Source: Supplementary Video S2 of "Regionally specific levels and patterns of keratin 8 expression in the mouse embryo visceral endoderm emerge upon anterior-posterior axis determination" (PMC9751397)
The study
The authors use a knock-in reporter mouse to record where keratin 8, an intermediate filament protein of epithelial cells, is found from the late blastocyst to gastrulation, in fixed and live embryos.

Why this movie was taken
It is live imaging of one K8-eYFP embryo at embryonic day 5.75, dissected out and kept in culture at 37°C. At this age the embryo is an egg cylinder with an embryonic and an extra-embryonic region, both covered on the outside by the visceral endoderm. Yellow is keratin 8 fused to YFP, made under the native Krt8 regulatory sequences; there is no other marker and no drug treatment. Single panel; each frame is a 3D reconstruction of a confocal stack, one every 15 min, from 0 to 120 min (clock at top left). Scale bar 50 µm. The frames carry no labels for regions or for anterior and posterior.

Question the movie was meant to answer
How is keratin 8 distributed across the live embryo, and what do the outlines it marks show about visceral endoderm cell shape and arrangement over two hours?

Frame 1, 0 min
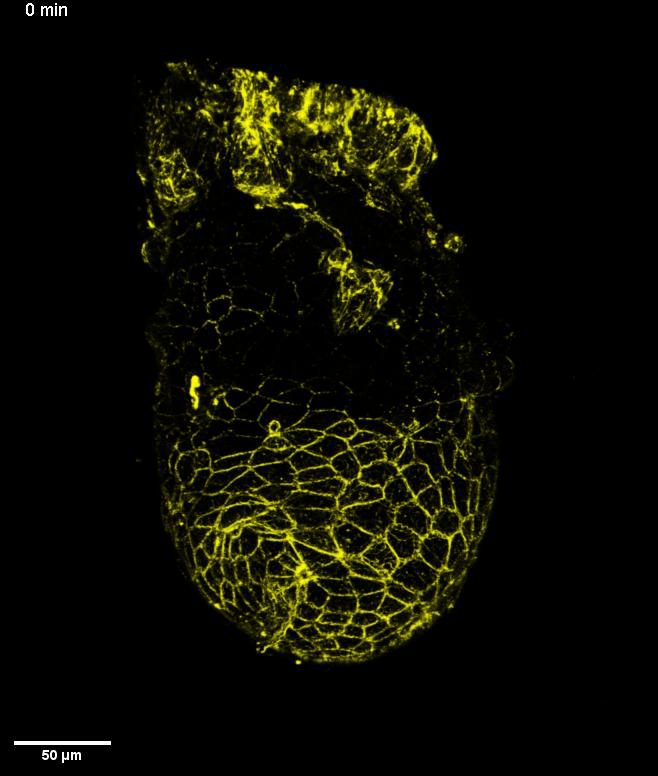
The visceral endoderm is a single-layered epithelium that wraps the egg cylinder, nourishing the embryo and, through its anterior cells, helping to pattern the epiblast. Keratin 8 pairs with type I partners such as keratin 18 or 19, and in epithelia these filaments anchor at desmosomes and share load between cells. In other work, anterior visceral endoderm cells migrate proximally around this age, exchanging neighbours without breaking the sheet (PMC3042994), while multicellular rosettes form (PMC3274502). The movie asks where keratin sits in such a sheet and whether cell shapes and contacts change over two hours.

At the start, keratin 8 is strongly regionalised. Visceral endoderm over the embryonic half, down to the distal tip, carries it mainly at cell borders, forming a continuous polygonal mesh; most cell interiors hold only sparse puncta, but a tangled filament patch lies in the distal third. Beside it, borders of more than five cells converge on one bright star, which fits a rosette or one cell with a constricted apex. Near the embryonic–extra-embryonic boundary, a small ring-shaped cell and a lens-shaped neighbour share one thick border, as a newly divided pair would. Over the extra-embryonic region, outlines are faint and broken, so these cells probably hold less cortical keratin. At the proximal end, probably the ectoplacental cone, cells instead fill with dense filament bundles. A lone cell with a similar cage-like network, trailing a strand, lies on the extra-embryonic surface, perhaps trophoblast or parietal endoderm left from dissection. Anterior cannot be assigned.

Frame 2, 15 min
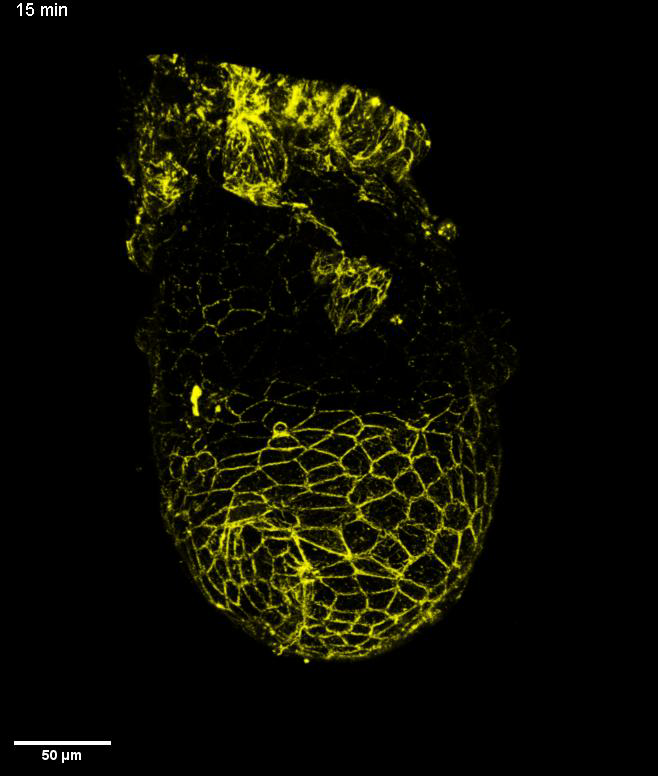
Over these 15 minutes the visceral endoderm largely holds its arrangement, but one stretched cell beside a band of crowded borders changes its keratin: its interior, dotted with puncta at 0 min, is now evenly and faintly filled. In blastocysts of a K8-YFP mouse, diffuse keratin rises as cells enter mitosis and clears at its end (PMC4355630), so this cell is probably dividing, although no chromosome marker shows it. The other embryonic cells can mostly be matched to their earlier outlines. The bright convergence near the distal tip persists, still joined to stretched cells, which favours a lasting multicellular junction over a chance overlap. I see no clear neighbour exchange; small displacements fit drift and slight tilt of the whole embryo.

In a large proximal cell, keratin bundles fan out more clearly from a dense focus toward the distal edge. The isolated cell's cage also changes: the small ring at its proximal end becomes a broader meshed lobe, and the main network opens slightly. Filaments are probably being moved and bundled by actin and microtubules, although cell rotation could contribute. Extra-embryonic outlines remain thin and beaded, so the regional difference in cortical keratin holds.

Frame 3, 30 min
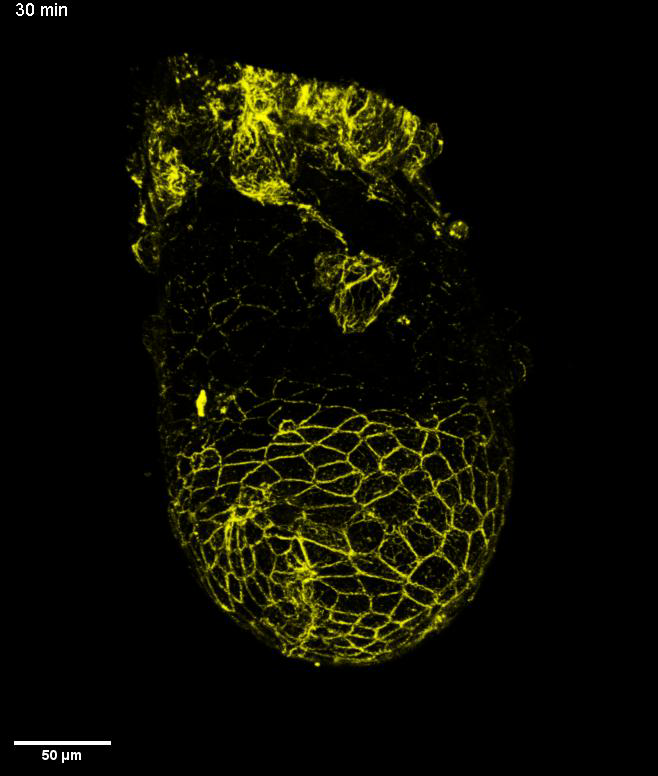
Visceral endoderm cells are probably dividing at the second focus, beside the distal star. The stretched cell that was evenly filled at 15 min is gone as one surface; in its place lie small profiles with granular, ragged keratin outlines, crowded against narrow cells. Their appearance fits two daughters re-forming their cortical keratin after mitosis, so the brighter focus need not mean tension. Just beside it, another cell now shows a smooth, puncta-free interior, perhaps the next to divide. The rest of the embryonic sheet remains continuous and most cells keep their neighbours. The convergence near the distal tip persists but looks less sharply star-shaped. I cannot confirm a neighbour exchange.

The isolated cell's keratin coarsens over this interval. Its fine mesh gives way to thicker struts around an open centre about 15 µm across, while the cell stays in place beside its strand. Existing filaments are probably bundling laterally and being drawn outward by actomyosin or microtubule transport, since overall intensity does not clearly rise. In the large proximal cell, the straight fan becomes wavier while its dense distal cap persists.

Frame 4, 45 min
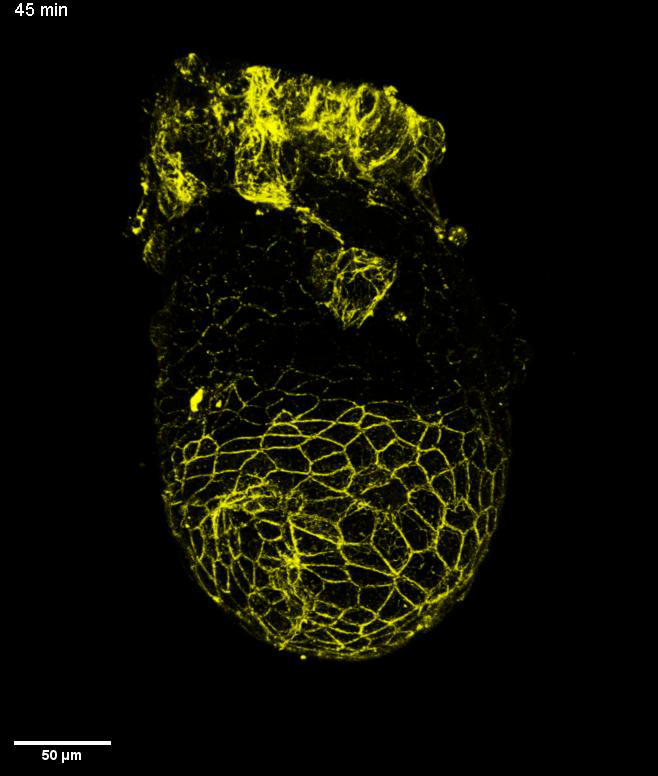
Divisions appear to spread through the embryonic visceral endoderm while the sheet stays intact. Beside the second focus, the cell with a smooth interior at 30 min is replaced by two small, ragged keratin profiles. Farther from the star, a cell next to a large rounded neighbour now loses its puncta and takes on a smooth, faint fill, probably as it enters mitosis in turn. Near the distal tip, the main convergence is again a sharp star with borders radiating from it, so its softer look at 30 min was not a lasting loss. Near-parallel strands run across the second focus; they include the outlines of these small cells, and tension along shared contacts may also align them. Many surrounding polygons keep their neighbours, and I cannot confirm an exchange.

The small ring-shaped cell near the embryonic–extra-embryonic boundary continues to widen, from about 9 to 11 µm, and becomes triangular, as expected of a new daughter enlarging its surface.

In the isolated cell, thick bundles still frame an open centre while the mesh at its distal end becomes finer and denser, so its coarser frame persists.

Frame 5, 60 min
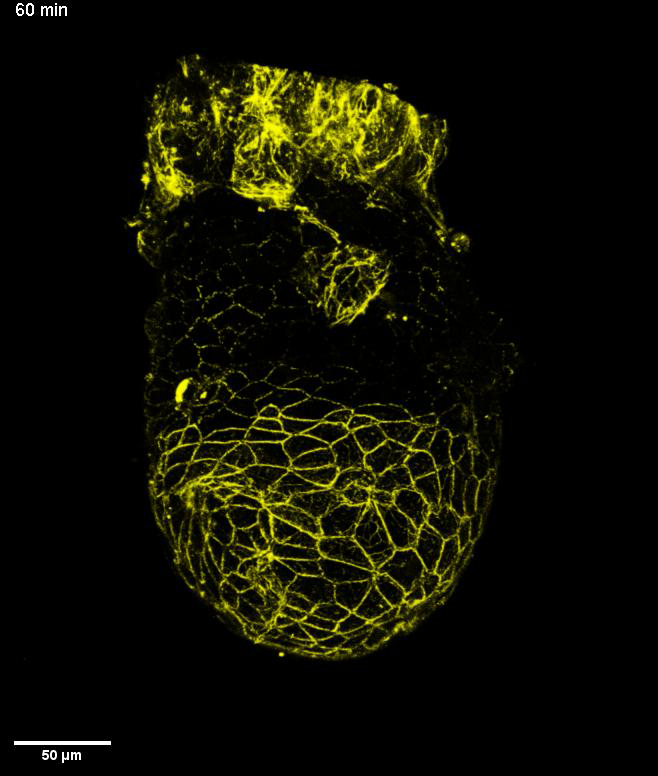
A visceral endoderm cell has probably divided within the embryonic half. The smooth, puncta-free cell of 45 min is replaced by two smaller cells on either side of a bright new node, where surrounding borders are drawn in. That pattern fits a cleavage furrow pulling neighbouring contacts inward, with keratin returning to the new cell-cell border; it argues against a rosette or a delaminating cell. Around the same time, a more distal cell takes on the same smooth interior, so it may be next. In the cell just below the node, fine keratin strands still branch across the surface, so some filaments span the cell as well as lining its borders.

Elsewhere, one contact between neighbouring embryonic cells shortens from about 6 to 3–4 µm, which actomyosin could drive. The older distal star is more diffuse again, so its sharpness fluctuates. The strands at the second focus persist. The small cell near the boundary keeps its widened cap shape.

The isolated cell keeps its open centre framed by bundles, which thicken along its distal flank, so its keratin is shifting steadily outward from the middle.

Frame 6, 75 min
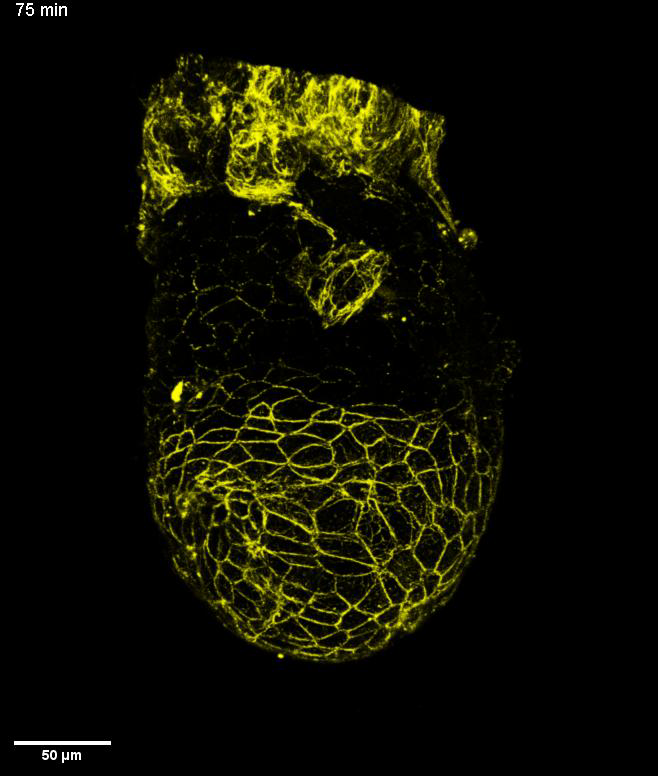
The two small cells formed around the 60 min node stay separate, with a clear keratin-lined border between them, which supports a completed division. Their border is now longer and the surrounding contacts no longer meet at one sharp point, as expected when the furrow relaxes and the daughters enlarge. The more distal cell that was smooth at 60 min now fills with fine, dispersed keratin grains, probably still in division. Elsewhere, the shortening contact seen at 60 min has closed to nearly a point, which could be the first half of a neighbour exchange; no new contact has grown out. The fine strands in the cell below the node persist. The distal star remains compact and the second focus stays tangled. The middle of the embryonic sheet lies about 2 µm closer to extra-embryonic landmarks, while the whole embryo drifts sideways.

In the isolated cell, thick bundles still frame an oval, filament-poor space crossed by a thin strand, perhaps a cage around the nucleus. In the large proximal cell, the radiating focus becomes curved loops while the dense distal cap stays, so the inner network rearranges against a more stable cortical bundle.

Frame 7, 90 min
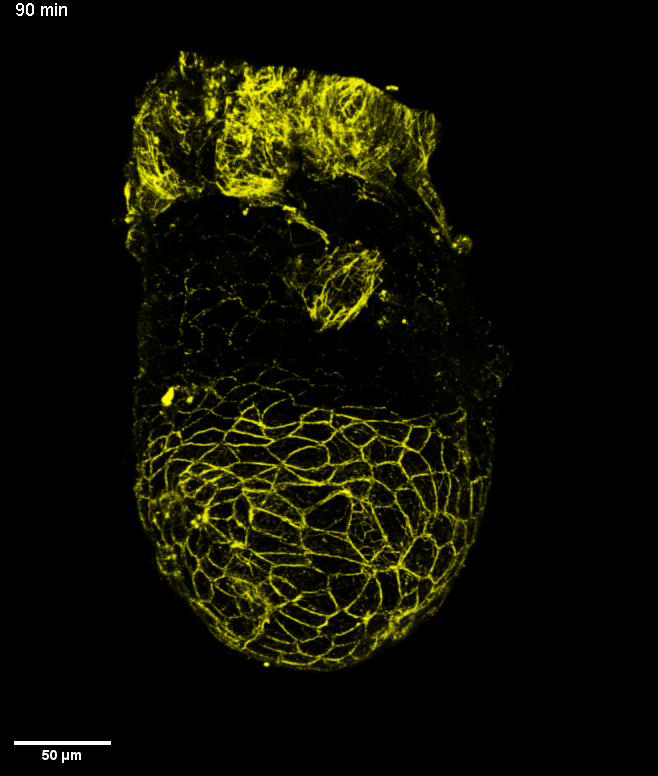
A second, more distal visceral endoderm cell probably divides. The cell filled with dispersed keratin at 75 min is replaced by a small triangular cell crossed by strands and another small cell beyond a bright junction, where neighbouring borders have been pulled together. The daughters of the earlier division are larger, and the bright streak now lies along the edge of one of them. The distal star loses most of its radiating shape, leaving a compact bright point, so the borders that met there are beginning to separate. The middle of the embryonic sheet lies another 3–4 µm closer to the extra-embryonic region, whose outlines hold their places, so the movement is not simply a turn of the whole embryo. The contact that closed by 75 min remains a point.

The isolated cell retains its oval, filament-poor space with thin strands across it, while the bundles along its distal flank become thicker and straighter. In the large proximal cell, the loops loosen into an open mesh above the unchanged distal cap. Its neighbour's bundles straighten and converge toward the same edge, where actomyosin tension may be aligning them.

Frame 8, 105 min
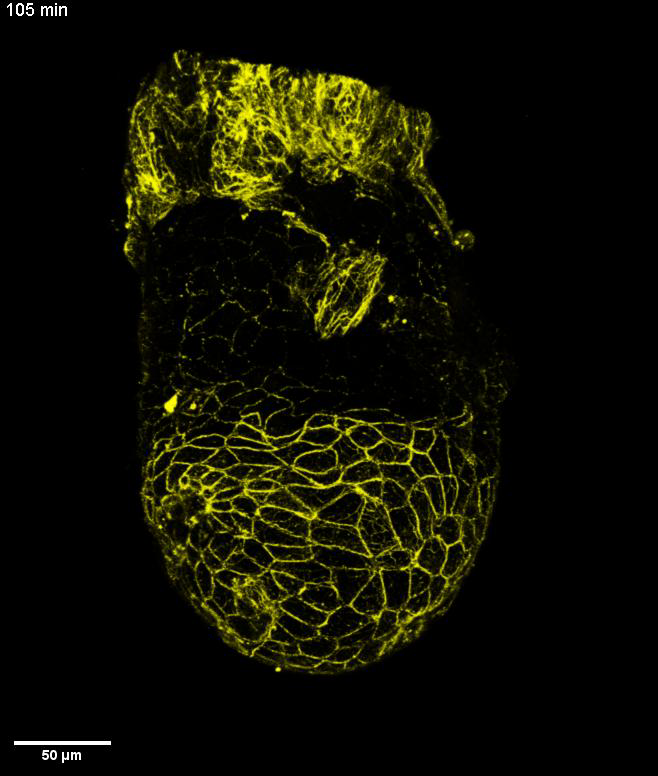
The embryonic visceral endoderm is shifting proximally relative to the extra-embryonic sheet, and faster than before: its middle moves about 7 µm closer to the isolated cell in these 15 minutes, while the extra-embryonic outlines keep their arrangement. The boundary between the two regions bends into a shallow wave and cells just distal to it look flattened. In other work, anterior cells migrate toward this boundary while the extra-embryonic sheet stays static (PMC3042994); that may be happening here, although bending of the embryonic half could contribute and no anterior marker is present.

Beside the large stretched cell next to the 60 min node, two junctions separated by about 6 µm at 90 min now nearly meet at a sharp, keratin-rich point. Actomyosin shortening is a likely cause and could be the first half of a neighbour exchange, but no new contact has grown out. The former distal star has opened into ordinary polygons joined by short, bright borders, so this multicellular junction has resolved. Along one flank, small cells crowd around a bright junction.

In the isolated cell, long bundles lie near-parallel around a space that stays open. In the large proximal cell, the dense distal cap loosens into curved loops, so it is less stable than earlier frames suggested.

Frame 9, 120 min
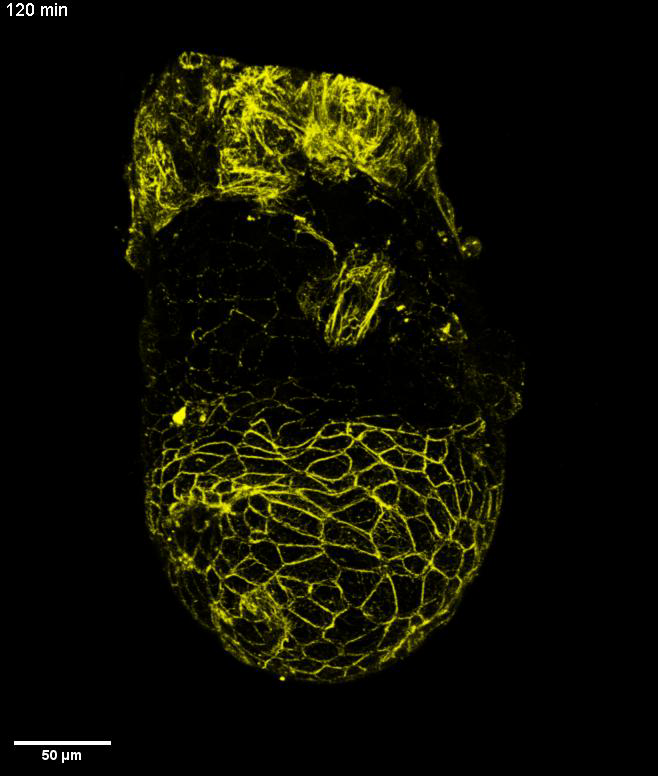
Visceral endoderm cells along one flank of the embryonic half are being squeezed into a narrow band. Small oval cells beside the crowded junction noted at 105 min flatten, and their borders draw together into a thick keratin-rich cable running toward the middle of the sheet, near where parallel borders lay at the second focus earlier. The embryonic sheet moves a further 3–5 µm toward the extra-embryonic region, so these cells may be compressed between advancing cells and a boundary that does not yield; actomyosin tension or early buckling could also contribute, and tilt of this curved flank may exaggerate it.

At the 105 min meeting point, the junctions separate again along a new direction. The border that joined the lower junction at 90 min now joins the upper one, leaving a short link of about 4 µm between two cells that previously met only near a point. This is probably a neighbour exchange within the intact sheet, though the link is faint and only one frame shows it. The daughter beside the 60 min streak opens from a wedge into a polygon as it enlarges.

In the isolated cell, bundles straighten along two sides of its central space. The regional keratin pattern holds throughout the two hours.

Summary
The visceral endoderm behaves as a continuous epithelium that divides and shifts while its keratin 8 stays concentrated at cell borders, probably anchored at desmosomes. From 0 to 120 min, keratin outlines stayed strong over the embryonic half and thin and beaded over the extra-embryonic half, while proximal cells, probably ectoplacental cone, kept dense filament bundles. Several embryonic cells took on a smooth or diffuse keratin fill (15, 30, 45 and 60 min), each followed within 15–30 min by two small cells, so they probably divided; the 60 min node is the clearest case. A star of more than five borders in the distal third, present at 0 min, lost its radiating form by 90 min and opened into ordinary polygons by 105 min. The middle of the embryonic sheet moved about 20 µm toward the extra-embryonic region, mostly after 60 min, and flank cells were squeezed beside a keratin-rich cable by 120 min. The isolated and proximal cells rearranged their bundles throughout, and their total signal rose about 1.5-fold, against under 10% in the embryonic half.

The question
The movie answers the distribution part clearly for this embryo: keratin 8 outlines embryonic visceral endoderm cells strongly and extra-embryonic ones weakly, and forms dense networks at the proximal end, in every frame. On shape and arrangement, it shows a mobile embryonic sheet beside a static extra-embryonic one, as reported for anterior visceral endoderm migration (PMC3042994). Cells range from compact to stretched, probable divisions add small cells, one contact closes by 75 min, and another closes at 105 min and probably reopens between new neighbours at 120 min. The shift cannot be a rigid turn of the embryo, because extra-embryonic landmarks and the distal tip keep their spacing, but bending of the embryonic half could contribute. The 15 min interval and unknown anterior prevent a firm claim of directed migration, and one embryo cannot show how typical this is.

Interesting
Keratin seems to report mitosis in this sheet: a smooth fill, then granular keratin or ragged new outlines, then two cells. In K8-YFP blastocysts, diffuse keratin likewise rises on mitotic entry (PMC4355630), and visceral endoderm divisions are coordinated with anterior migration (PMC6553843). I am fairly sure of the 45–60 min division, moderately sure of the others. A chromosome marker at 2–3 min intervals would test it.

The distal star resolves within two hours, whereas an earlier live study saw rosettes form but not resolve (PMC3274502). I am fairly sure the borders separate, but not whether this was a rosette or one cell relaxing its apex. Membrane and myosin reporters, with laser cuts of the star and the cable, would separate these.

Keratin rearranges faster in the isolated and proximal cells than along visceral endoderm borders. The isolated cell also spreads, and from 30 min its bundles frame an open centre, perhaps around the nucleus. Junctional anchoring may stabilise one filament pool while the other is remodelled; the rising signal could mean more keratin or a change of view. Photobleaching in both places, with and without actin or microtubule inhibitors, would compare turnover.

